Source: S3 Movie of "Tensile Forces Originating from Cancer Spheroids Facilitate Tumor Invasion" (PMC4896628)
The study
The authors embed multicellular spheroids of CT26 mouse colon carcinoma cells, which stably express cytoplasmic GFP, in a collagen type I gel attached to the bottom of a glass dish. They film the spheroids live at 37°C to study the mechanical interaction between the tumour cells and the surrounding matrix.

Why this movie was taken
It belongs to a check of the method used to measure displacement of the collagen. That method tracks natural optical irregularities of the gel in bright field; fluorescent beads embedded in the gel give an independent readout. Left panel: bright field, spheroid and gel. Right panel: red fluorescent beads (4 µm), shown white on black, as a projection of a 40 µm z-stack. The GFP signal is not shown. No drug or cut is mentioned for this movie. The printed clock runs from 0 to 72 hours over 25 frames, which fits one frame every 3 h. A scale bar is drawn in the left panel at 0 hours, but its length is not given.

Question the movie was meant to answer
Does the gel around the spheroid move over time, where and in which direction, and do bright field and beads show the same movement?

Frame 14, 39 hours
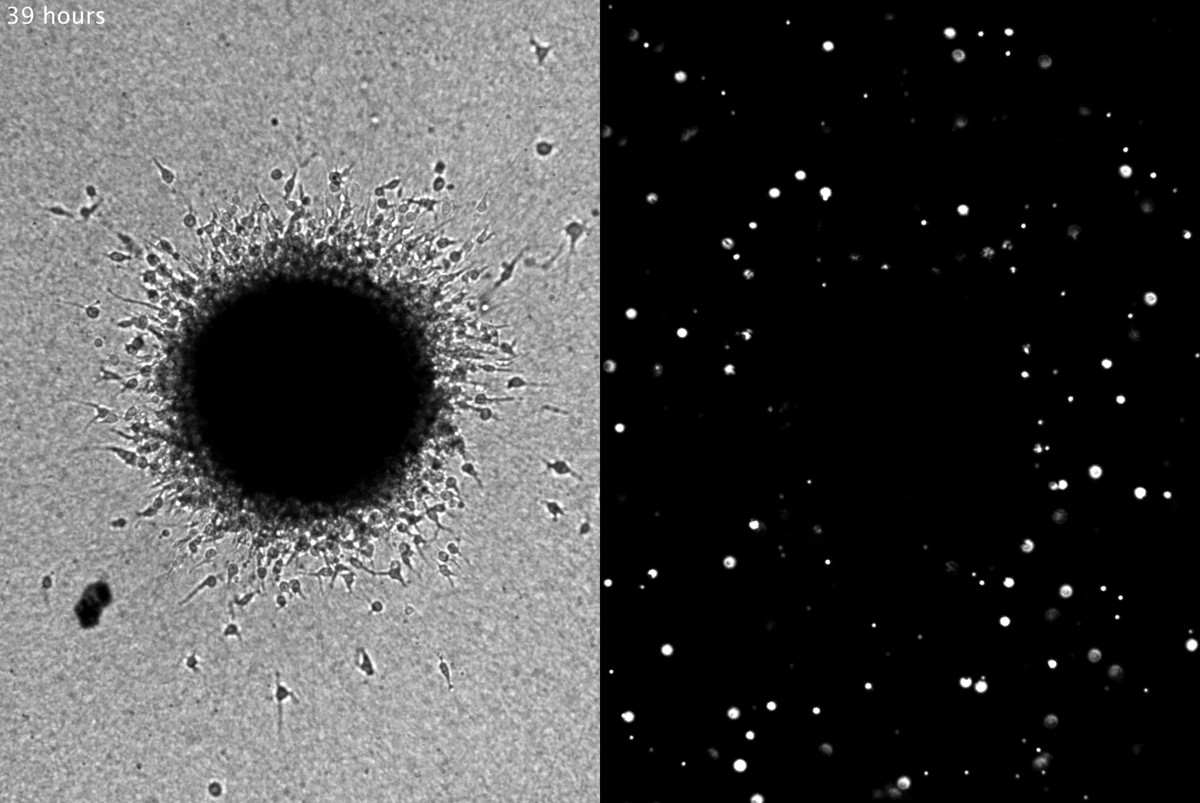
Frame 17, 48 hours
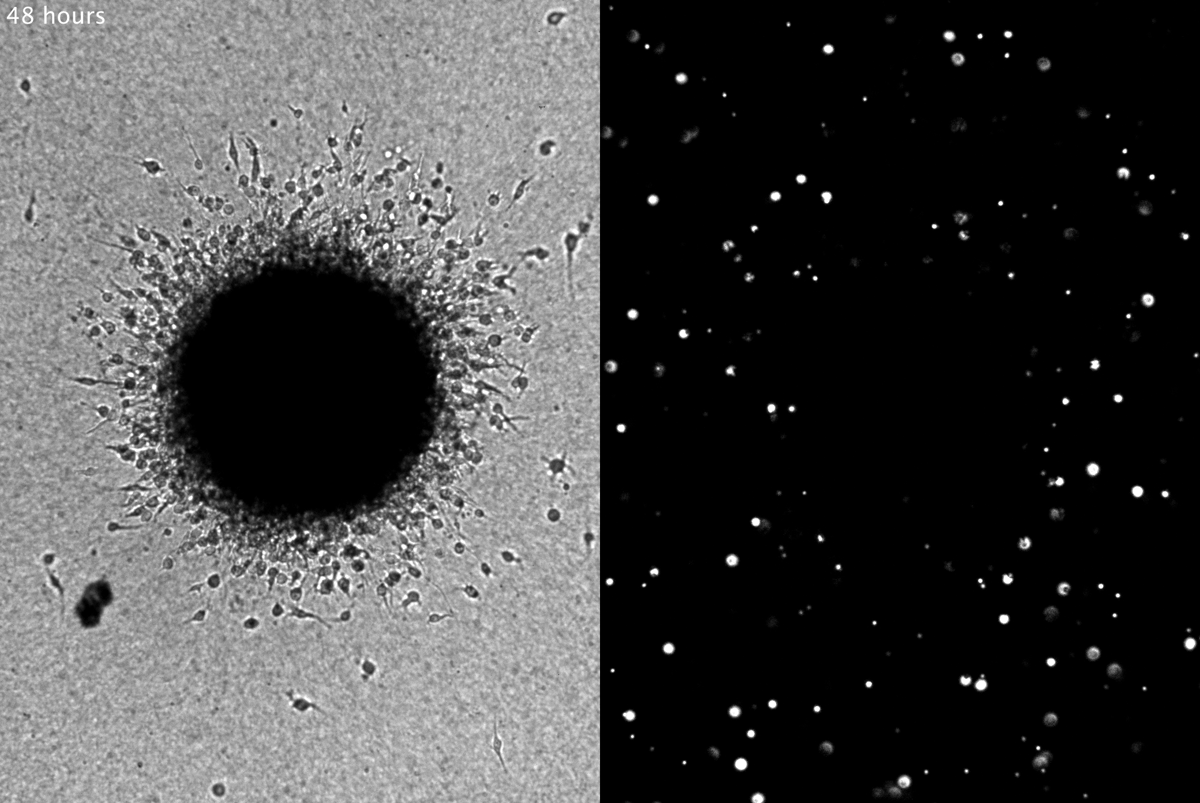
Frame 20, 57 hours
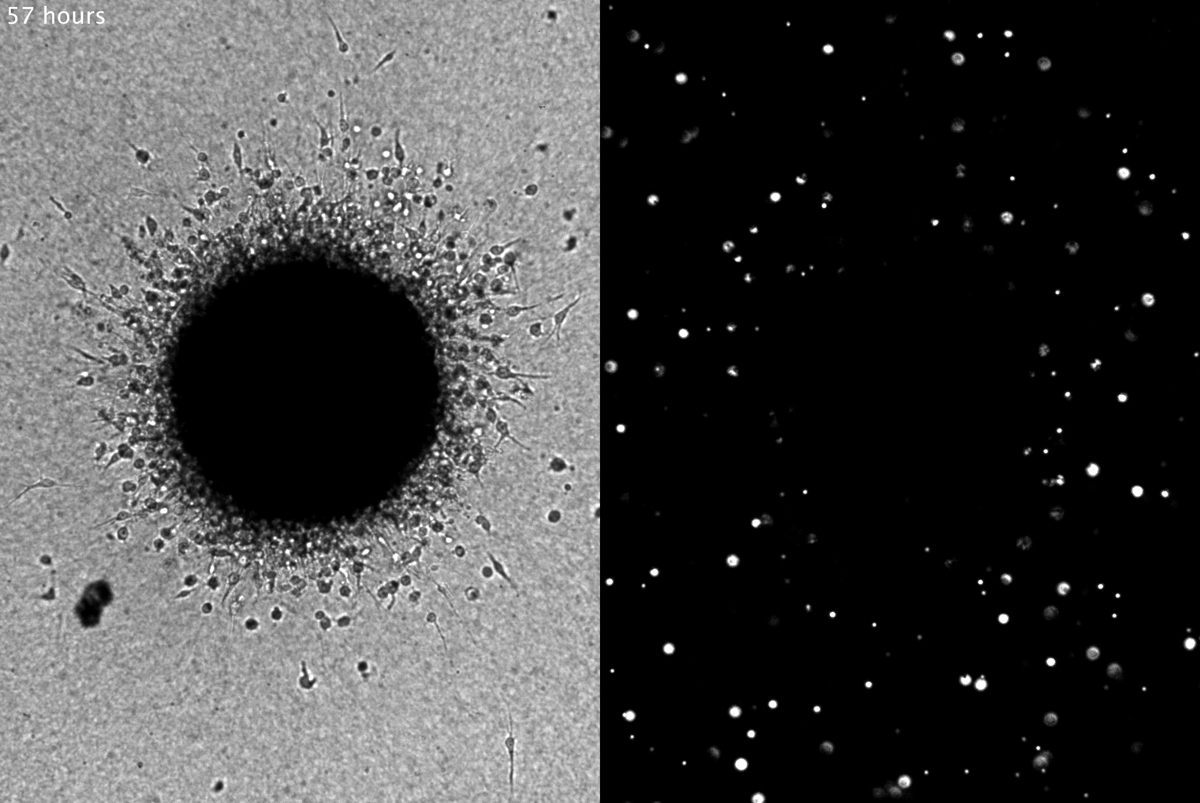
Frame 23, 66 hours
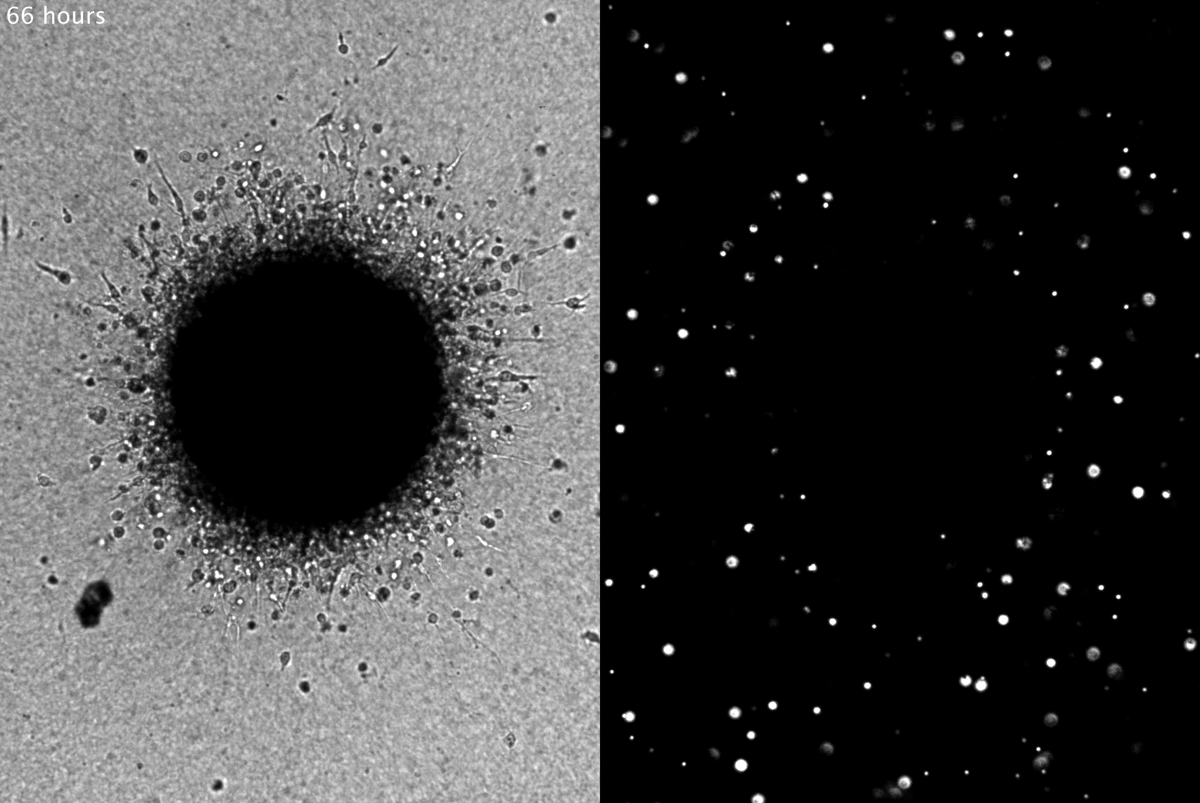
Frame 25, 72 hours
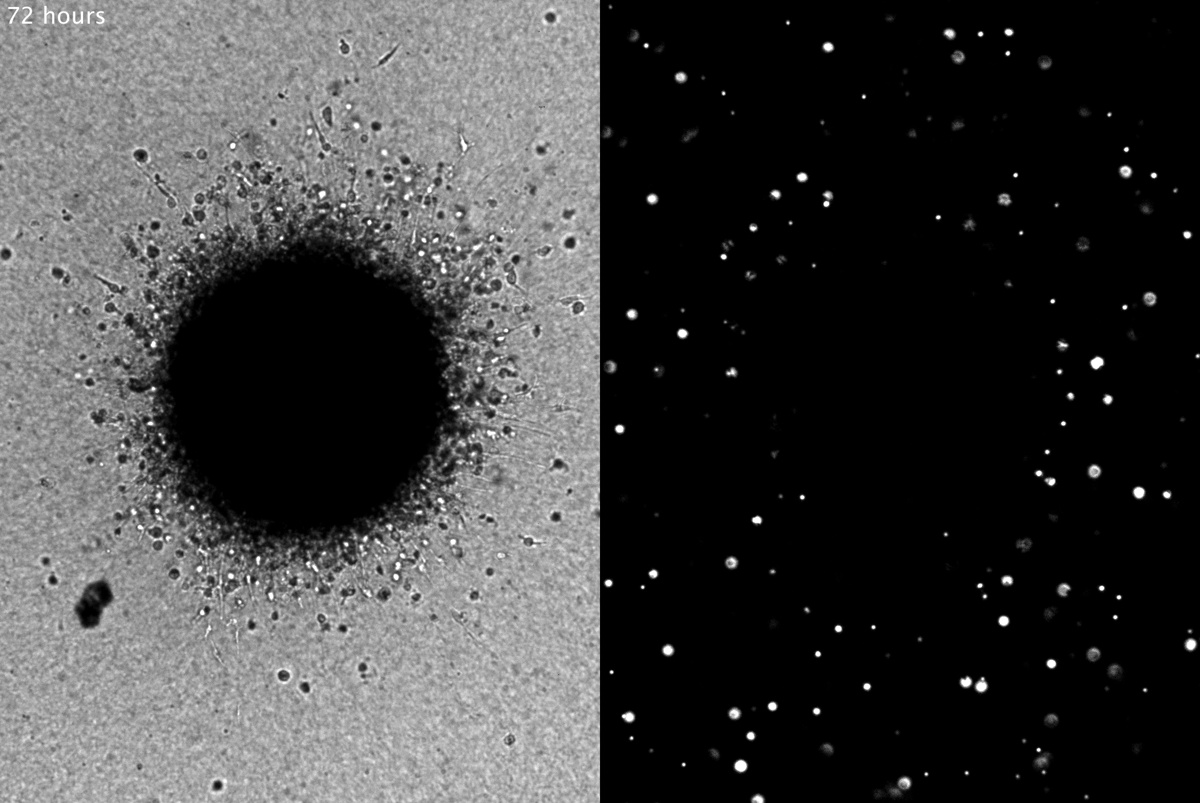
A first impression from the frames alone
The inward pull stalls and then partly reverses on every side while cells still fill the invasive zone. Tracking in the notes shows distant beads and gel texture stopping near 50 h and easing outward from about 54 h, giving back roughly 9% of the displacement in similar proportion everywhere. Over the same period more crown cells look round and several leaders stop advancing. A proportionate return is what partial loss of traction on a tensed network would produce. Pressure from the widening opaque mass is the main alternative, and slow gel swelling or evaporation is a third. The movement is subpixel-scale by eye and rests on the two readouts agreeing.

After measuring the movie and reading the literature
Gel pulled by tumour cells eases back late
In one filmed ball of tumour cells, the surrounding collagen is pulled inward for two days, stops near 51 hours and then gives back about a tenth of its movement on every side by 72 hours, for a reason the movie cannot settle.

Tests this explanation needs and lacks: recoil under a contractility drug at 50 and 72 h, a viability stain, a cell-free gel and a second uncut spheroid. None can be run from the files. The finding rests on one specimen.

In that specimen the movement is real. Of 70 clean bead tracks, 70 move outward between 51 and 72 h, by a median of 2.0 px with almost no sideways component, giving back 11.5% of their inward displacement. The turn falls at 51 h at all radii. Bright-field texture agrees independently: 99% of 141 tiles outward, median 1.8 px. The authors' own arrows in S4, apparently the same specimen, flip from inward to outward.

The return follows each bead's earlier displacement better than a uniform scale change or a push falling off with distance. It is not perfectly proportional: the share is smaller close to the mass, where few beads survive, and power-law slopes do not separate the models. The mass also grew while the gel was moving inward, and slowed at the end while recoil did not, so growth alone is unlikely.

Crown activity falls by about a third and the visible invasion edge stands still in the same hours. The likeliest account is that the cells hold the elastic gel less tightly. That is inferred. Collagen degraded near the cells would look alike. I had taken fading GFP as a sign of an unwell culture, but Fig 1A shows similar fading from the start, so bleaching or ordinary ageing is possible and the cause stays open. The first reader's "cells still fill the zone" holds for occupancy, not advance; rounding was not counted.

It does not repeat elsewhere. S5 is this specimen and probably stops near 48-51 h, before the reversal. S7, a different spheroid in a cut gel, still draws its edge inward to 72 h at 2 of 3 positions.

The paper reports deceleration, explains it by stiffening and states that force is not released. Fig 3 averages a speed map that appears to ignore direction, so outward flow would be added as contraction. How many of its 19 spheroids recoil is unknown.

Nearest opened paper: Mark 2020, isotropic relaxation in 20-minute twitches. What remains new is a slow, one-way return in one CT26 spheroid: a new case of a known kind.

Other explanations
(1) Loss of load-bearing collagen near the cells by degradation or yielding, about 15%: would release tension with much the same spatial form; not separable here. (2) Pressure from the widening mass, about 15%. For: the core grows from 147 to 169 px in radius, and Fig 1C shows growth beyond 72 h. Against: it grew at 2-5 px per 3 h throughout the inward phase and slowed to 0.9 px in the last interval while recoil did not; recoil is not largest next to the mass and 1/r and 1/r2 fit worse. (3) Slow swelling or medium change, about 12%. For: no cell-free control. Against: uniform dilation fits worse, no rise with radius. (4) Scale, registration or focus, about 3%: StackReg was used, but rotation is near zero, dilation fits worse, and beads and bright field agree; bead flux is flat from 51 to 72 h. No static mark was found to test scale directly. (5) Tracking noise, below 1%.

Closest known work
Nearest: PMC7192581 (Mark 2020; opened in passages): collagen around spheroids over 24 h. Monotonic inward deformation in most types, no net outward deformation; primary Luminal B spheroids relax and re-contract in about 20 min twitches with isotropic outward matrix movement, read as falling contractility. Same: isotropic partial return. Left as new here: a slow, one-way return over about 21 h after two days, in one CT26 spheroid. PMC4896628 (source; opened): reports deceleration only. PMC7854660 (opened in passages): describes deliberate recoil after an inhibiting or lethal reagent; same physics. PMC11078555 (opened in passages): collagen displacement over time for spheroids and explants; no reversal in those passages. PMC11069407, PMC10585335, PMC4791242: seen only in searches, not opened.

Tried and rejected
Early scripts failed on an empty bead patch and a missing library option; reruns worked. A search for fixed dirt as a scale reference found no mark static throughout. The dark debris turned back only about 0.2 px and is defocused, so it neither supports nor refutes. A bright-pixel count for rounding was confounded by falling bright-field brightness. Power-law slopes (-0.35 and -0.75, overlapping intervals) did not separate models. GFP fading as a sign of ill health was downgraded after Fig 1A. S5 as a non-repeat was rejected: it is this specimen and probably ends before the reversal.

